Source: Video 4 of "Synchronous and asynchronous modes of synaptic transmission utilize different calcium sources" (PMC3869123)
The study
The authors use paired patch clamp recording and live calcium imaging at the nerve-muscle synapse of zebrafish larvae (72–96 h after fertilization) to ask which calcium sources serve different modes of transmitter release from the caudal primary (CaP) motor neuron.

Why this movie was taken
It is the second example of a CaP motor neuron given a prolonged depolarisation in tetrodotoxin (TTX, 1 µM), which blocks sodium channels and so action potentials. The neuron is loaded through the patch pipette with a calcium indicator (grey, brighter when calcium rises), probably Fluo-4 as in the first example. In that example the cell was stepped from −80 to +50 mV for 2 min, and each frame was a flattened stack of 15 sections 1 µm apart, with 1 s between stacks; this movie is probably the same, but its exact protocol is not stated. Single panel. Printed clock 1 to 240 s; scale bar 20 µm. A white dot probably marks the depolarisation, as the dot marks stimulation in other videos of the paper.

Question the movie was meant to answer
Does calcium change in the motor neuron during prolonged depolarisation without action potentials, and if so where and when?

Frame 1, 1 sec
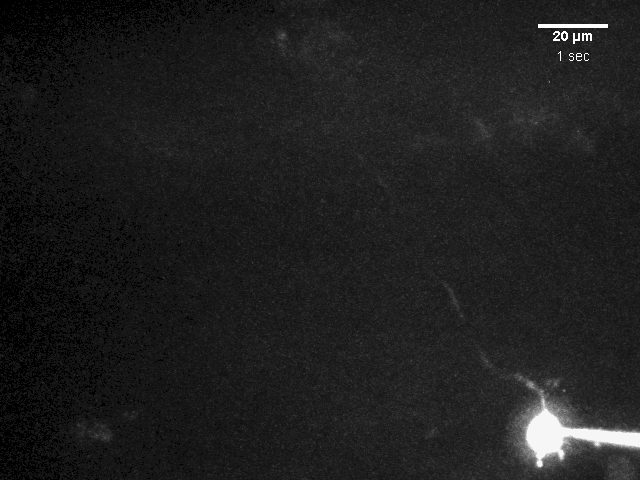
The caudal primary motor neuron sits in the spinal cord and sends one axon out to the ventral fast muscle of its segment, where the axon branches and forms many release sites. Normally a sodium-driven spike sweeps down this axon and opens voltage-gated calcium channels at the terminals; the brief calcium influx triggers synchronous release of acetylcholine, and calcium that lingers or arises elsewhere can support later, asynchronous release. TTX removes the spike, so a voltage step at the soma can spread only passively. The test is whether sustained depolarisation alone raises calcium, and whether the rise begins near the soma or in the distal arbor.

The neuron appears to be at rest: no stimulus dot is shown, and the axon is only a thin, faint, interrupted process. It can be followed for roughly 50 µm from the soma, is lost, and is barely detectable again 75–95 µm out. The distal arbor cannot be made out, which fits low resting calcium, though sparse indicator or depth in the tissue could also hide it. The patched soma and its short processes glow intensely beside the dye-filled pipette, mostly reflecting the indicator load; the soma is saturated, so calcium changes there will be hard to read. The axon and arbor are therefore the informative compartments.

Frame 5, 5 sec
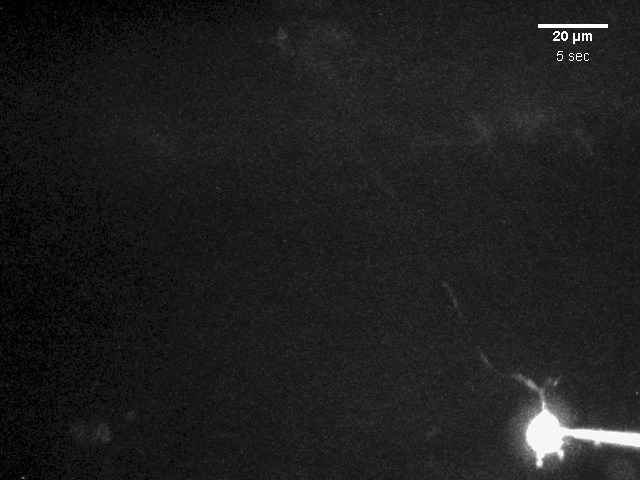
The motor neuron stays at rest through these first seconds, with no sign of calcium entry. The proximal axon keeps the same faint, interrupted course, the stretch 75–95 µm out stays barely detectable, and the short processes beside the axon's base change no more than the second-to-second flicker. The distal arbor remains invisible and no stimulus dot has appeared, so the membrane is probably still held near its negative resting voltage, where voltage-gated calcium channels are mostly closed and pumps and exchangers keep free calcium low.

This steadiness makes a useful baseline. Indicator diffusing in from the pipette is not visibly brightening the axon over 4 s, and no spontaneous calcium transients appear along the visible stretch, as expected if TTX has silenced spiking, although a quiet, clamped neuron would look the same. A later rise that clearly exceeds this flicker could therefore be read as calcium rather than dye loading, provided it is fast.

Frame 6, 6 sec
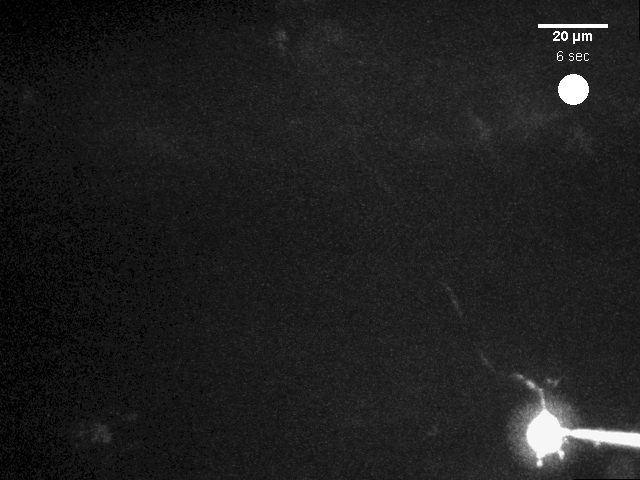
The motor neuron has probably just been depolarised, since the stimulus dot appears now, but it shows no calcium response yet. The saturated somatic area and its surrounding glow are no larger than before. The visible axon keeps its faint, broken course, including the barely detectable stretch 75–95 µm out, the arbor is still undetectable, and small differences along the proximal axon and its side processes stay within the earlier flicker.

A spike would cross this axon within milliseconds, and in the paper's spiking control recording the terminal arbor brightens within a fraction of a second of the dot. The quiet axon here therefore fits TTX having removed the regenerative signal. If the step is to +50 mV, as in the first example, channels near the soma would open but the drive on calcium would be weak; farther out, passive loss of voltage could leave a smaller depolarisation. How much reaches the terminals is unknown, and the step may have begun only partway through this stack.

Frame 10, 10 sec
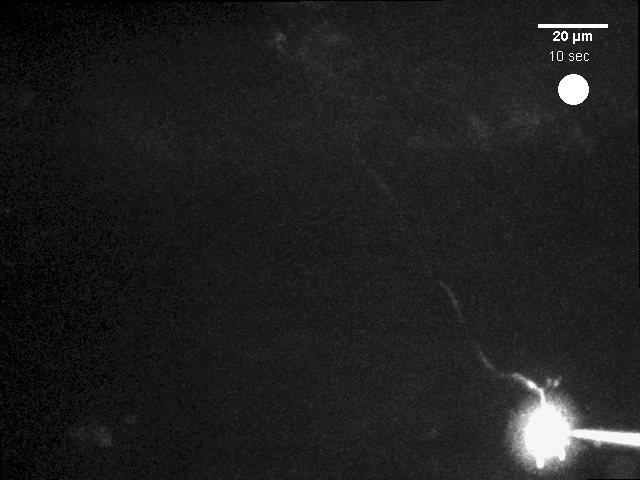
The motor neuron now shows a calcium rise near the soma and in the first part of the axon. From 7 s the saturated somatic area widens steadily, engulfing the bases of its short processes, and is more than half as large again by 10 s. The first 16 µm of axon brightens with it from 7 s, and the axon 20–50 µm out follows weakly by 9–10 s. This progression makes a focus shift at the dot less likely and supports somatic calcium entry, probably through voltage-gated channels held open by the step.

The gradient fades away from the soma, and the slow spread over seconds is unlike a spike. Calcium and calcium-bound indicator diffusing out of the soma could contribute close to it, but local entry along the depolarised proximal axon would look similar and is the easier explanation for the early, weak rise farther out.

The faint stretch of axon 75–95 µm out shows no convincing rise yet, and the terminal arbor remains undetectable.

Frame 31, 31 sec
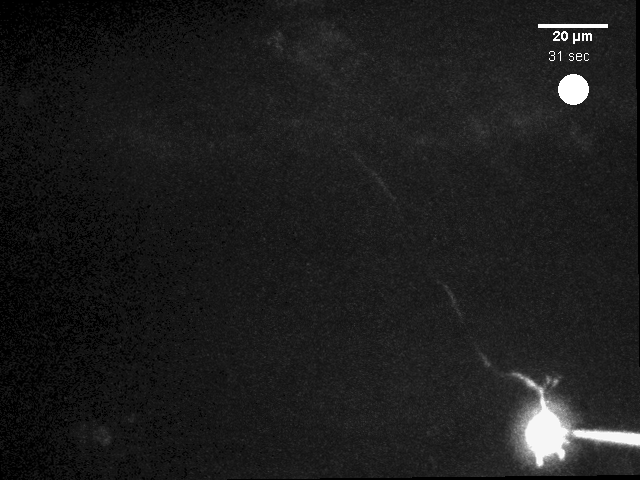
The motor neuron's somatic calcium rise peaks at about 13 s and then declines, although the depolarisation should still be on. The saturated somatic area shrinks until its short processes re-emerge, and the first 16 µm of axon, brightest at 13–17 s, dims gradually with it. Calcium entry near the soma has probably fallen below removal: voltage-gated channels can inactivate during a long step, while pumps, exchangers and mitochondria keep clearing calcium. Bleaching could add to the decline but would not explain the preceding rise.

The axon farther out behaves differently. The stretch 40–50 µm from the soma rises by roughly half by 14 s and holds or still gains slightly at 31 s. The stretch 75–95 µm out climbs from about 10 s and has roughly doubled by 25–30 s, even as the proximal axon fades. Neighbouring tissue does not brighten with it, so a depth shift is unlikely. This is probably a small, slow distal calcium rise driven by passively spread depolarisation, with indicator filling as the main alternative. The core of the terminal arbor may share it, but single frames still do not show it.

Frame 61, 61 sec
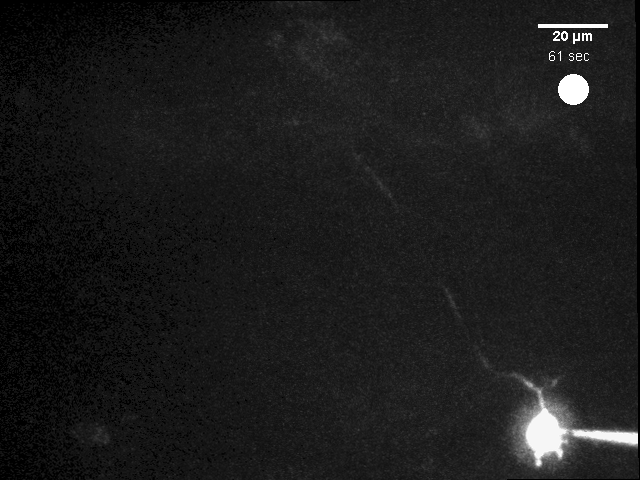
The motor neuron settles into two different states along its length after about 55 s of depolarisation. Near the soma, calcium is still falling: the saturated somatic area has shrunk to about its size before the step, and the first 16 µm of axon and the short processes beside its base keep dimming. Removal therefore still exceeds entry there, as expected if channels have inactivated, although the pipette and background also fade, so some of the loss is bleaching.

Farther out, the small rise holds. The axon 40–50 µm from the soma stays well above its resting level, and the stretch 75–95 µm out keeps about twice its resting signal without gaining more. A plateau that starts within seconds of the step fits a weak, balanced calcium entry better than indicator filling, which should keep creeping upward, but filling that had already levelled off cannot be excluded. The terminal arbor is still too faint to make out in a single frame, so any calcium rise there is small.

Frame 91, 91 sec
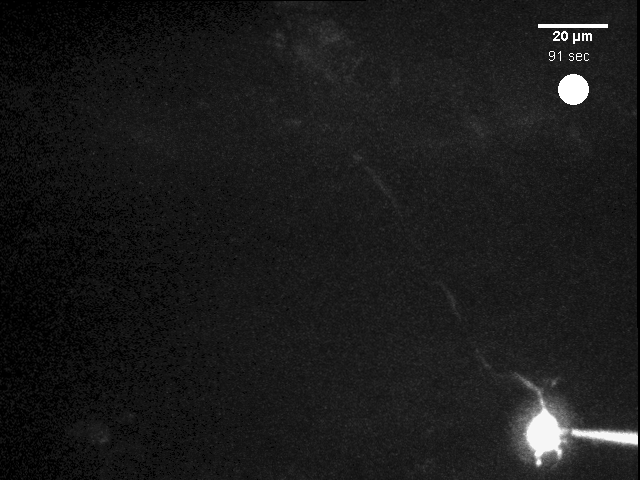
The motor neuron remains in its quiet state about 85 s into the depolarisation, with no calcium wave. The first 16 µm of axon and the short processes beside its base continue their slow fade and the saturated soma shrinks a little more, now below its size before the step. That undershoot cannot be read as calcium below rest, because the pipette and background fade too and bleaching or a slow depth change would do the same.

The axon 75–95 µm out holds about twice its resting signal, with flicker but no further gain, so the weak distal elevation persists while the proximal axon loses its own. A faint spot at the far end of this stretch stands out a little more at 91 s, but a single appearance this weak is within the flicker. It would count as local calcium entry or release only if it persisted or grew. The terminal arbor shows no clear response in single frames, so a larger distal response to depolarisation without spikes must be either absent or delayed well beyond the somatic rise.

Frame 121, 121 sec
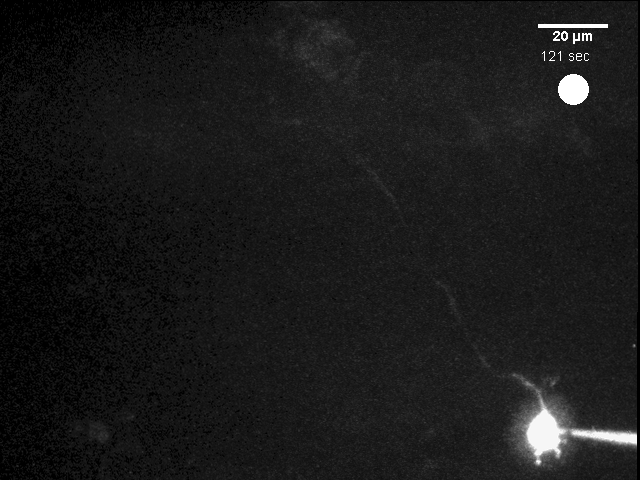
The motor neuron holds its quiet state through nearly two minutes of depolarisation, and still no calcium wave starts in the axon or arbor. The first 30 µm of axon and its neighbouring short processes have faded to about their level before the step, while the soma remains saturated. The early rise near the soma has therefore been cleared as far as this movie can tell, although slow bleaching could hide a small remaining elevation.

The weak distal elevation remains: the axon 75–95 µm out is still about twice as bright as at rest. A barely visible trace beyond its end belongs to the core of the arbor, where a few varicosities have stood just above background since the first half minute without growing since about 60 s. This is a small standing calcium elevation or slight indicator filling, not a new event. The faint spot seen at 91 s does not persist, so it gives no support for local calcium release.

If the step lasts 2 min, as in the first example, it should end within seconds. A larger distal rise could still come late, even after repolarisation.

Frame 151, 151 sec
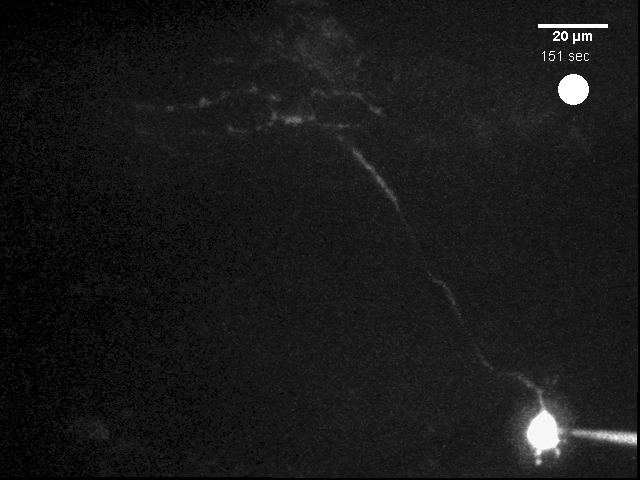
The motor neuron now launches a late calcium wave about two minutes after the dot. It starts in the proximal axon, not as a renewed somatic rise: the axon 16–27 µm from the soma flares at 127–129 s and peaks near 130 s, while the saturated soma does not widen. The axon 39–50 µm out then jumps at about 133 s and peaks by 134–136 s. The front therefore crosses some 20 µm in about 4 s, near 5 µm/s. The proximal flare is brief and gone by about 137 s.

The axon 75–95 µm out and the first varicosities, probably bearing release sites, begin rising at 130–135 s. They have no sharp front but climb steadily, so the arbor is distinct by 141–151 s and still brightening.

Passive voltage spread would be almost instantaneous, and diffusion from the soma should not flare the axon ahead of it. Regenerative release from internal stores is a plausible guess, with delayed local entry possible in the arbor. A 2 min step begun at 6 s would end at about 126 s, so the wave may follow repolarisation, which briefly strengthens the drive on calcium. The dot stays on, but in the first TTX example it also outlasts 2 min, so it does not settle this.

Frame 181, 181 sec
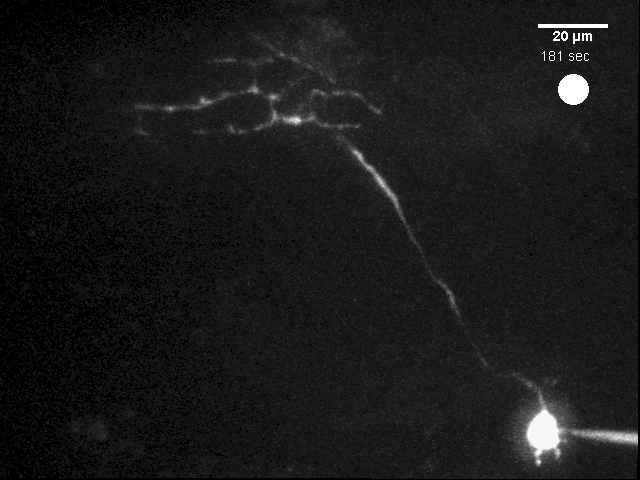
The motor neuron holds calcium high throughout its distal arbor, and a second rise has just begun there. Between 151 and 161 s, branches that were broken strings of varicosities become continuous, and fainter branches farther out emerge. The rise slows to a near plateau by about 165–177 s. From 178 s the arbor and the axon 75–95 µm out brighten again together, the axon gaining about half as much again within 3 s. The axon 39–50 µm out follows a second or two later and is still climbing steeply at 181 s, while the first 20 µm of axon stays dim.

This order is the reverse of the earlier wave: the new rise starts distally and is moving toward the soma. Renewed spread from the soma cannot explain it. A depth shift is also unlikely, because neighbouring tissue and the pipette do not change and the segments brighten in turn. Store release or a burst of calcium entry in the distal axon are both possible; the movie cannot tell them apart.

The branches rise together within about a second, with no clear front inside the arbor. Such prolonged calcium could support asynchronous acetylcholine release, but release is not measured here.

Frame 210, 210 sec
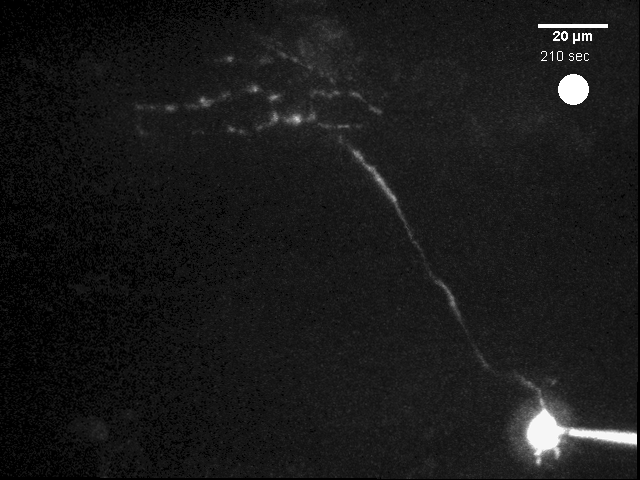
The motor neuron's second calcium rise travels back toward the soma and then fades. The axon 39–50 µm out, climbing at 181 s, reaches about three times its earlier level by 183 s, and the axon 21–27 µm out lights at 184–186 s. From the distal axon the front covers some 60 µm in about 4 s, roughly 10–20 µm/s. It stops about 16–20 µm from the soma, where the axon shows no rise, perhaps because calcium handling near the soma is still depressed or because the large soma drains the front. A depth shift is a poor explanation: the segments brighten in turn, and the pipette brightens only from about 191 s, without a matching jump in the axon.

From about 185 s calcium declines together over most of the lit neuron. By 210 s the varicosities, the thin branches, the axon 75–95 µm out and the axon 39–50 µm out have each lost roughly a quarter to a third of their peak. Thin branches break back into strings only because they started dimmer. Clearance by pumps and mitochondria probably now exceeds supply, as stores empty or channels inactivate. Whether the voltage step is still on is uncertain.

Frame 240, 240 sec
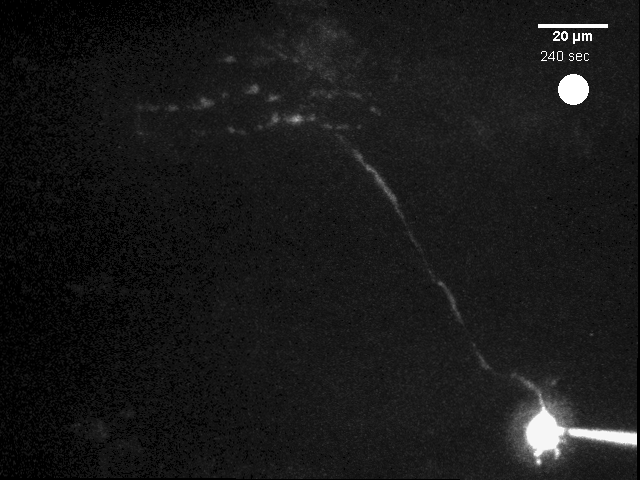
The motor neuron keeps clearing its late calcium load, with no further wave before the movie ends. From 210 to 240 s the arbor and the axon beyond 40 µm fade gradually and together, with no front sweeping through them, to about half their peak. Varicosities and thin branches fade in nearly the same proportion, so the varicosities outlast the thin branches mainly because they hold more indicator. The axon nearer the soma, together with the soma, brightens slightly, but the pipette does too, so a slow depth or loading change is the likelier cause there. Removal by pumps, exchangers and mitochondria therefore probably still exceeds supply in the distal neuron, though bleaching could add to the fade.

Calcium has probably not returned to rest, because the arbor remains several times brighter than during the first two minutes. The dot persists but cannot show that the step is still on, so the decline may follow repolarisation, channel inactivation or store depletion. Overall, this neuron without spikes showed an early rise near the soma with a weak distal plateau, then, about two minutes later, a slow outward wave, a large distal elevation and a second rise that ran back toward the soma. The calcium source was not tested here.

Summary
The CaP motor neuron normally uses sodium spikes to open calcium channels in its muscle terminals. With TTX removing spikes, a somatic depolarisation should spread only passively, yet calcium still rises, in stages. From 7 s, just after the stimulus dot, the soma and proximal axon brighten, peak at 13–17 s and decline, consistent with entry through voltage-gated channels that then inactivate while pumps clear calcium. The axon 75–95 µm out roughly doubles by 25–30 s and holds that weak plateau. At 127–129 s a brief flare starts in the axon about 20 µm from the soma and moves outward at about 5 µm/s, reaching 39–50 µm at 133 s. The distal axon and varicose arbor begin rising at 130–135 s and climb for some 30 s to a near plateau. At 178 s a second rise starts in the distal axon and arbor and runs back toward the soma at roughly 10–20 µm/s, stopping 16–20 µm short of it by 186 s. The distal signal then falls to about half its peak by 240 s. Both fronts are far slower than a spike. Store release probably carries them, but local entry remains possible.

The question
Yes: calcium rises without spikes, first near the soma (7–17 s, shown by 1 versus 13 s), then strongly in the distal axon and arbor (from about 130 s, greatest at 182–186 s). Comparing 121 with 151 s shows the late rise best; 240 s shows that it persists.

The movie answers "whether" and broadly "where and when" for this cell. The saturated soma hides its own time course, and the weak distal plateau before 127 s could be partly indicator filling. It is unclear whether the late wave occurs during the step: a 2 min step begun at 6 s would end at about 126 s, just before the flare. The dot cannot decide, since in the first TTX example it also stays on beyond 2 min. In that example the slow wave left the soma at about 13–18 s and filled the arbor by about 85 s, within the stated step, so repolarisation is not needed in every cell. In the spiking control the arbor instead brightens within a fraction of a second of the dot. Without an undepolarised control, the late rise cannot be firmly tied to the step, and its source is untested.

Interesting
1. The late wave starts in the proximal axon about two minutes after the dot, without a visible new somatic rise, in contrast to the earlier start in the first example. Stores may need priming, or repolarisation may trigger it by briefly strengthening calcium drive. I am fairly sure of the pattern, unsure of the mechanism. Varying the step length with a recorded voltage trace would separate these; ryanodine or IP3 receptor blockers, store depletion and removal of external calcium would separate release from entry.

2. The second rise at 178–186 s runs from the distal axon back toward the soma. This suggests that the axon itself can regenerate the signal in either direction. I am fairly sure of the direction, because neighbouring tissue and the pipette do not change then, but each front is timed over only a few frames. Faster imaging of the axon would test it.

3. The early rise near the soma fades to its starting level while the distal axon keeps a weak elevation, suggesting that inactivation or clearance differs along the axon. I am moderately sure, since saturation, bleaching and indicator filling interfere. A ratiometric indicator or a calcium-insensitive volume dye, with calcium current recorded during the step, would test this.

